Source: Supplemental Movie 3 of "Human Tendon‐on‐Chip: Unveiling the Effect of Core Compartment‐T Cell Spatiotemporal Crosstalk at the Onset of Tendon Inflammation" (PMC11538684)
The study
The authors build a microfluidic chip with human tendon cells and aligned magnetic microfibres in a platelet lysate hydrogel (central core compartment), next to a side channel lined with endothelial cells (EA.hy926), and use it to study T cells.

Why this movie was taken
It is labelled Inf-ATc: the chip was treated with IL-1β for 4 h on day 7, washed, and later CD3/CD28-activated Jurkat T cells were introduced through the vascular side channel. Green marks the T cells (tGFP-expressing line; a figure legend says green cell tracker). Tendon and endothelial cells are not labelled here. Single fluorescence panel, epifluorescence. The methods give one image per 15 min for 24 h; the printed "1 frame/second, Speed (8X)" seems to be playback, but this is unsure. There is no printed clock or scale bar, and the compartments are not labelled in the frames.

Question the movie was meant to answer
Where are the T cells over time in this condition, and do their positions change?

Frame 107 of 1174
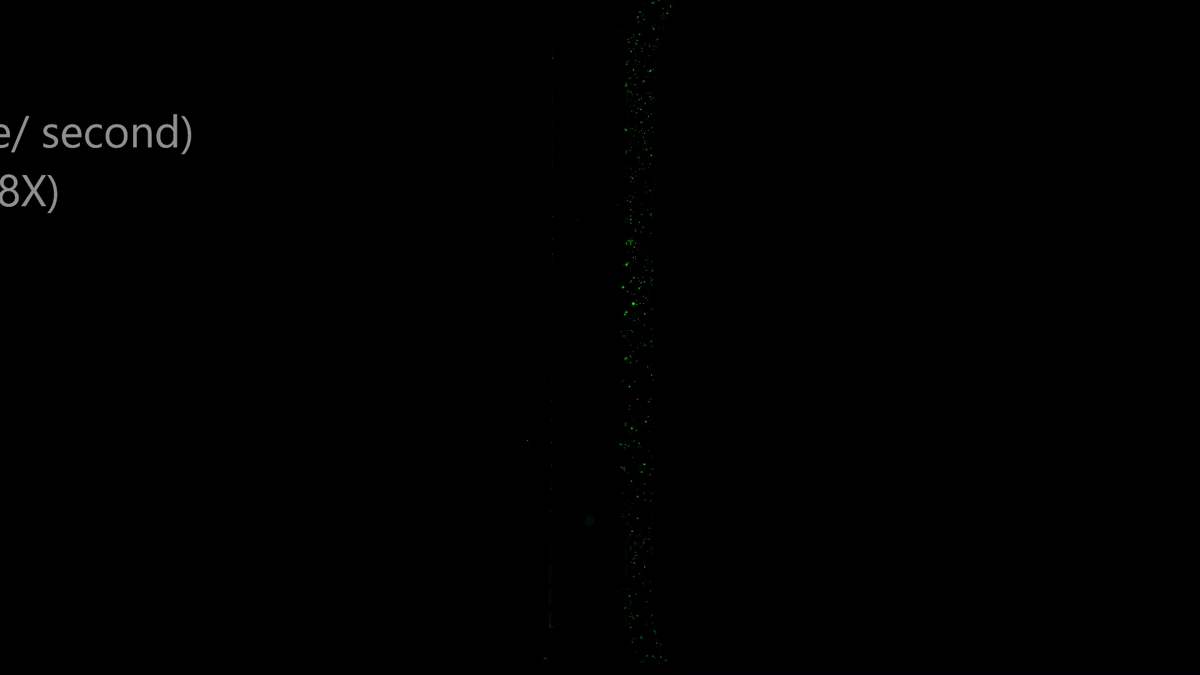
The chip rebuilds the border between tendon and blood supply: human tendon cells lie along aligned fibres in a platelet lysate gel, and endothelial cells line the neighbouring channel. Healthy human tendon already holds some T cells, and tendinopathic tendon holds more (PMC8292554). Tendon cells given IL-1β for 4 h and washed still released factors that drew CD3/CD28-activated T cells across a membrane (PMC8292554), and activated endothelium typically displays ICAM-1 and VCAM-1, so passing T cells can stick, crawl and cross. Here too the 4 h IL-1β pulse was washed out, so any effect of it on the T cells must come from a response the resident cells sustain. The Jurkat cells, already activated through CD3/CD28, test whether that response holds or draws them.

At this point the labelled T cells are almost all confined to one narrow strip with outward-curving ends, most likely the vascular channel they were loaded into. They are scattered along its whole length as single cells or small groups, more densely toward one end, which probably reflects uneven loading and settling. The adjacent region, presumably the core, is nearly empty; the faint points along its far edge mostly line up with the faces of the posts that bound the gel, so they are probably wall signal, though a stray cell or two is possible. One frame cannot distinguish adherent from merely settled cells, so this is an early distribution, with no clear evidence of infiltration.

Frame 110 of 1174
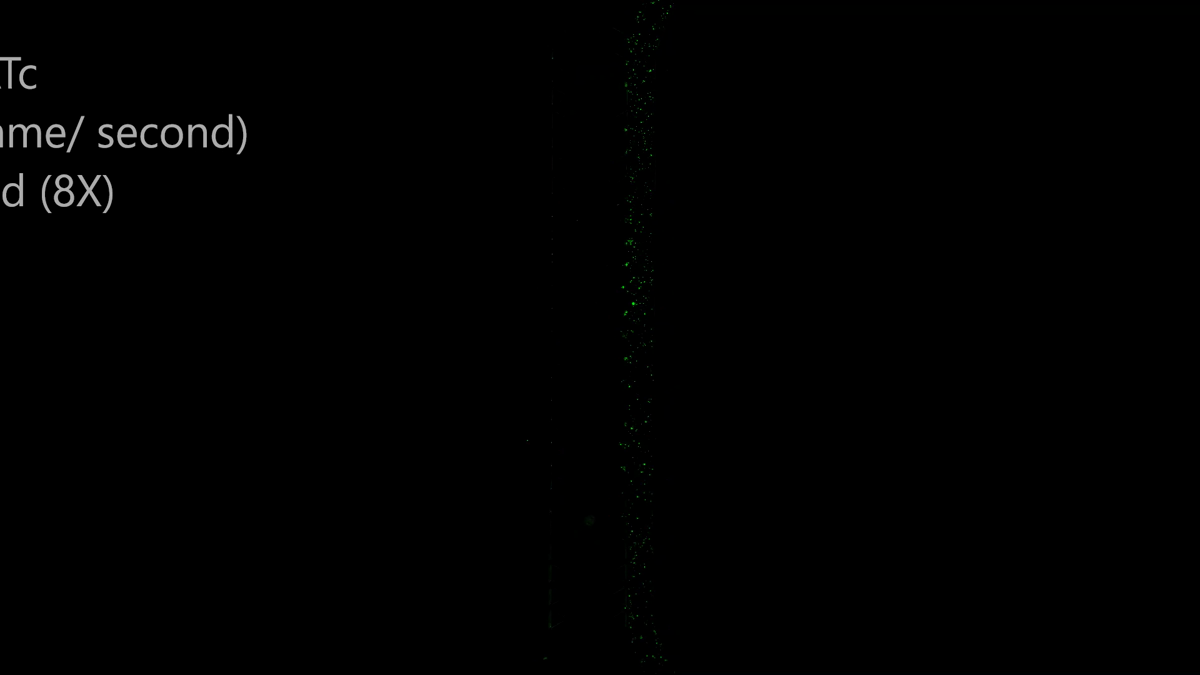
Most T cells hold their places while a few shift slightly within the presumed vascular channel, and the neighbouring presumed core has gained none. About 95% of the cells remain within a fraction of a cell's width of where they were, and roughly one in twenty of the brighter ones has moved by up to about a cell's width. This stillness should not be read as firm adhesion to the endothelium, because the interval is short: the video shows a new image about every four frames, so these two frames are probably one image apart. That step is about 5 min if the whole movie spans 24 h, or 15 min if the stated interval holds.

The faint points along the far edge of the core are unchanged, as wall signal would be, and give no sign of T cells arriving there. The small shifts could be crawling, or loosely settled cells being jostled.

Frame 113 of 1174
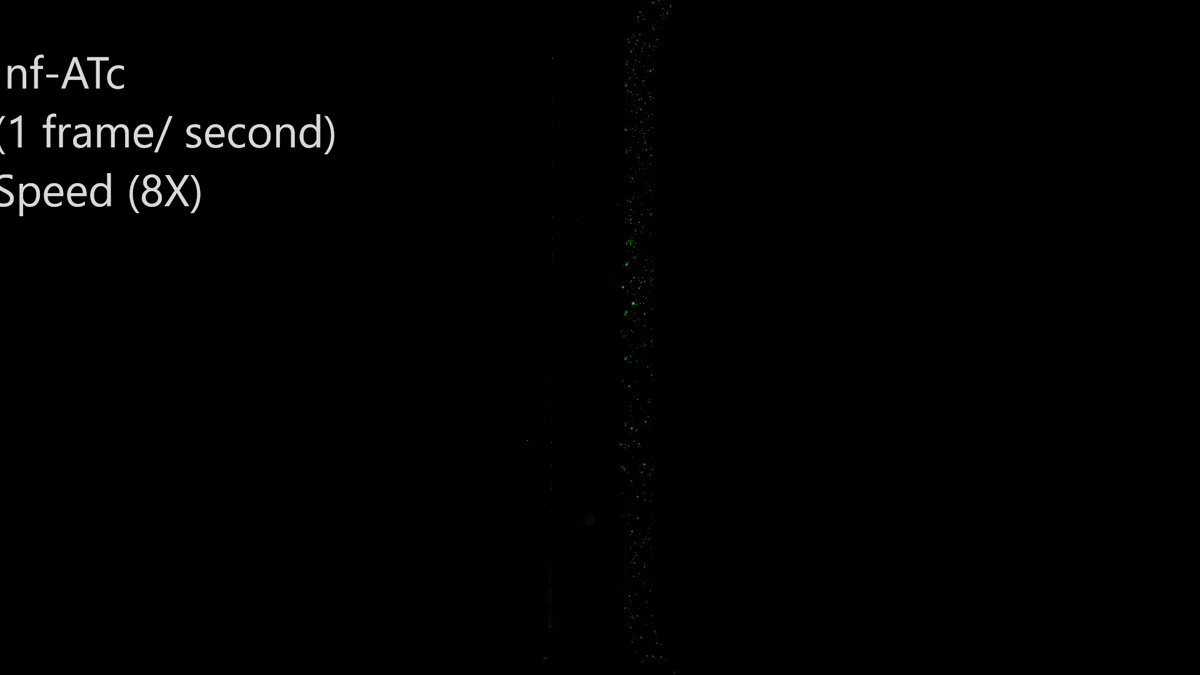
The T cells again did not visibly change position: the same single cells and small groups lie along the presumed vascular channel, and none has newly appeared in the presumed core. Only the title, which now shows the Inf-ATc condition, has moved, so this is probably still the same exposure and adds no information about whether the cells are adhering to the endothelium, crawling or at rest.

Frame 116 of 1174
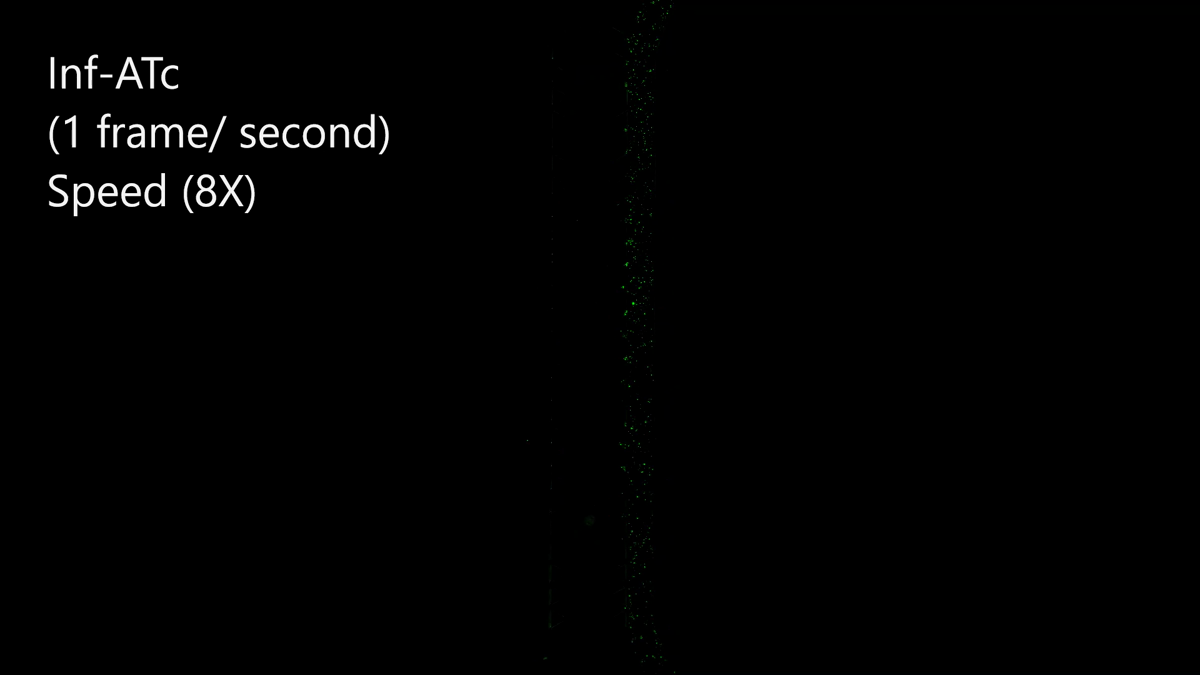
The T cells keep their overall arrangement along the presumed vascular channel while a minority make small moves within it, and the presumed core has gained none. A new image has probably replaced the last one: about a tenth of the brighter cells have shifted by up to a cell's width, and a few faint ones appear or disappear. Moves this small and scattered show no shared drift toward the IL-1β-primed tendon compartment, and they cannot tell crawling from loose settling. This remains close to the baseline against which later movement can be judged.

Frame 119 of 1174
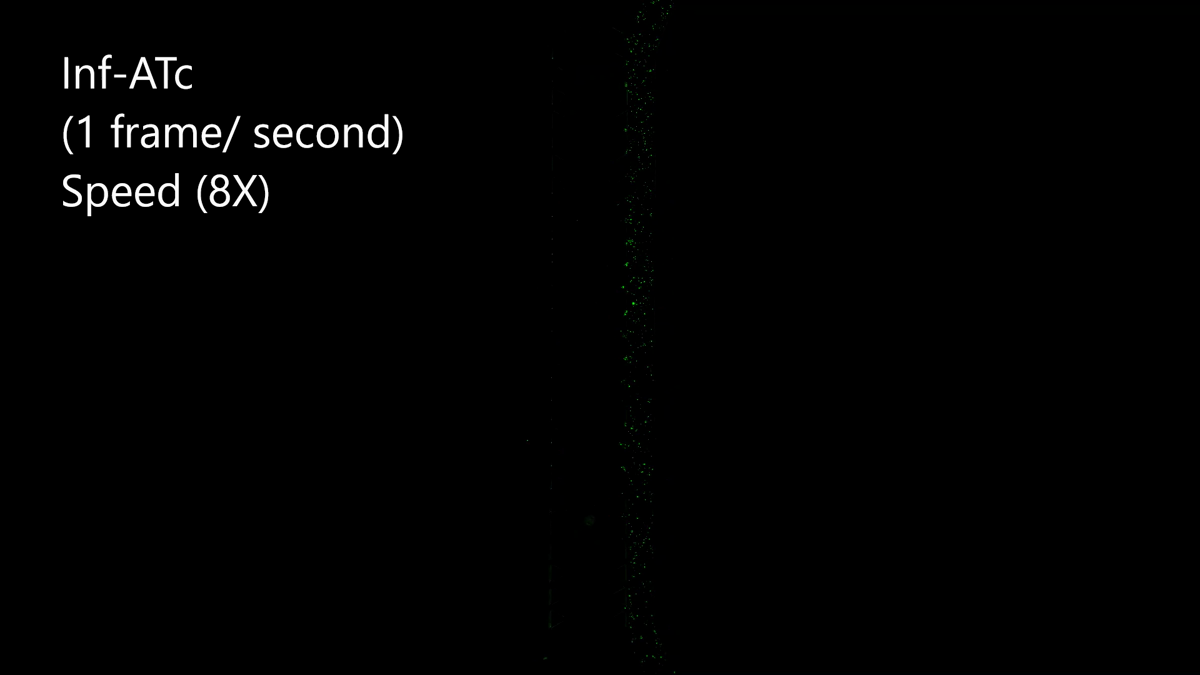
The T cells again shift only slightly within the presumed vascular channel, and none has newly appeared in the presumed tendon core. The larger groups hold their places while roughly one in twelve of the brighter cells moves by up to a cell's width, and some faint cells appear or fade, so this is probably a new image and not just compression flicker. The small moves fit cells that crawl, jostle or change focus where they lie. They do not show whether the IL-1β-primed chip is holding the T cells at the endothelium or leaving them simply settled, and nothing yet shows it drawing them across.

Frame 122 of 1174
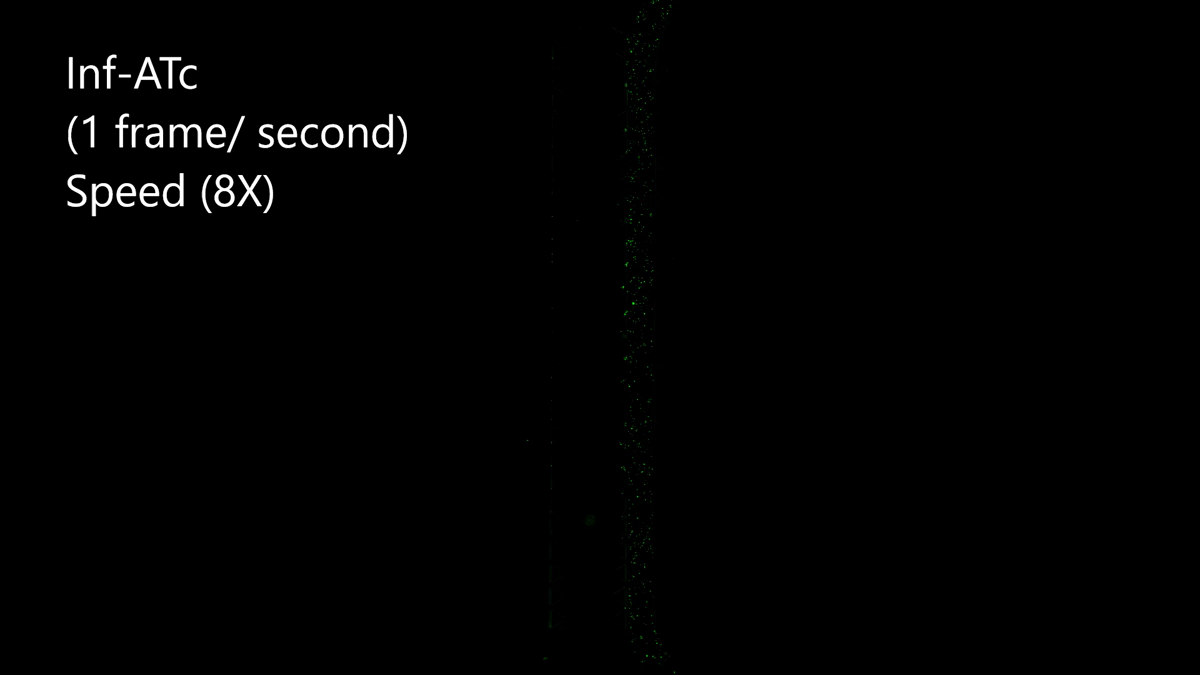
The T cells show no large relocation: the brighter cells and small groups still mark nearly the same places along the presumed vascular channel, and none has newly appeared in the presumed tendon core. Many of the fainter cells look slightly different in brightness, and this shared change along the whole channel fits video compression better than a change in the cells or their label.

A minority of cells also differ by up to about a cell's width, so a new image has probably appeared as well, although the compression step makes single shifts less certain here. T cells that mostly stay put and move locally could be weakly adherent or only settled, so the frame neither supports nor weakens the idea that the IL-1β-primed tissue retains or attracts them.

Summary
The chip places human tendon cells beside an endothelium-lined channel, recreating the border activated T cells would cross to enter inflamed tendon. Tendon cells given IL-1β for 4 h and washed release factors that draw activated T cells (PMC8292554), and IL-1β-treated umbilical vein endothelium binds more Jurkat cells (PMC5622139). Because the IL-1β was washed out here, only a sustained tissue response could carry its effect to the T cells; neither that response nor the resident cells are visible.

From frame 107 to frame 122 of 1174, the labelled T cells stayed in one narrow strip, most likely the vascular channel, as single cells and small groups. None newly appeared in the presumed core. The video shows a new image about every four frames, so these frames probably cover five successive images: about 20 min if the movie spans 24 h, or about 1 h if images are 15 min apart. Most cells held their places, while about one in five of the brighter ones shifted by up to a cell's width, with no shared direction. The fainter cells changed brightness together near frame 122, which fits compression. This near-stillness cannot distinguish adhesion from settling.

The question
Frames 107 to 122 answer the question partly. Nearly all T cells lie along the presumed vascular channel, unevenly spaced, and their positions change only slightly and locally. Faint outlines of the posts that bound the gel support the reading of core and channel.

The rest of the movie adds the longer view. The cells gradually rearrange within the channel, so that by frame 301 most are no longer exactly where they were, yet the core still holds only zero to two faint points through frame 1141. No substantial infiltration is therefore visible. The abrupt shifts of the whole field near frames 755 and 1037 also occur in the C1-Tc and C2-ATc movies, so they are repositioning, not migration.

Those two movies, probably control chips, also keep most labelled cells in the channel. Between early and late frames, detectable spots fall from about 219 to 158 here and from 66 to 23 in C2-ATc, which could mean better retention on the primed chip. Unequal loading, label brightness and one movie per condition leave IL-1β's role unproven.

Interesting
1. Many of the brightest T cells and groups lie toward the core-facing side of the channel, especially midway along it: 15 of the 20 brightest at frame 107, although only about half of all cells lie on that side. In C1-Tc and C2-ATc the figure is 10 of 20. This could reflect preferential capture near the primed tissue, but loading flow could do the same, and the difference is weaker by frame 301. Confidence is low to moderate. Replicate chips, with and without ICAM-1 or VCAM-1 blockade, would test it.

2. The T cells differ in brightness, and some bright spots may be small clusters. Activated T cells often adhere to each other through LFA-1 and ICAM-1, but uneven label or focal depth is equally plausible. Confidence is low. Confocal imaging with a nuclear dye, with and without LFA-1 blockade, would test this.

3. The presumed core contains a diffuse spot that stays in place to the end and faint points along its far edge, mostly on the line of the posts. These are probably not arriving T cells but autofluorescent material and wall signal. A few points beyond the far posts could be stray cells. Confidence is moderate for the wall signal and low for the rest. Imaging before loading, then CD3 staining afterward, would separate these.

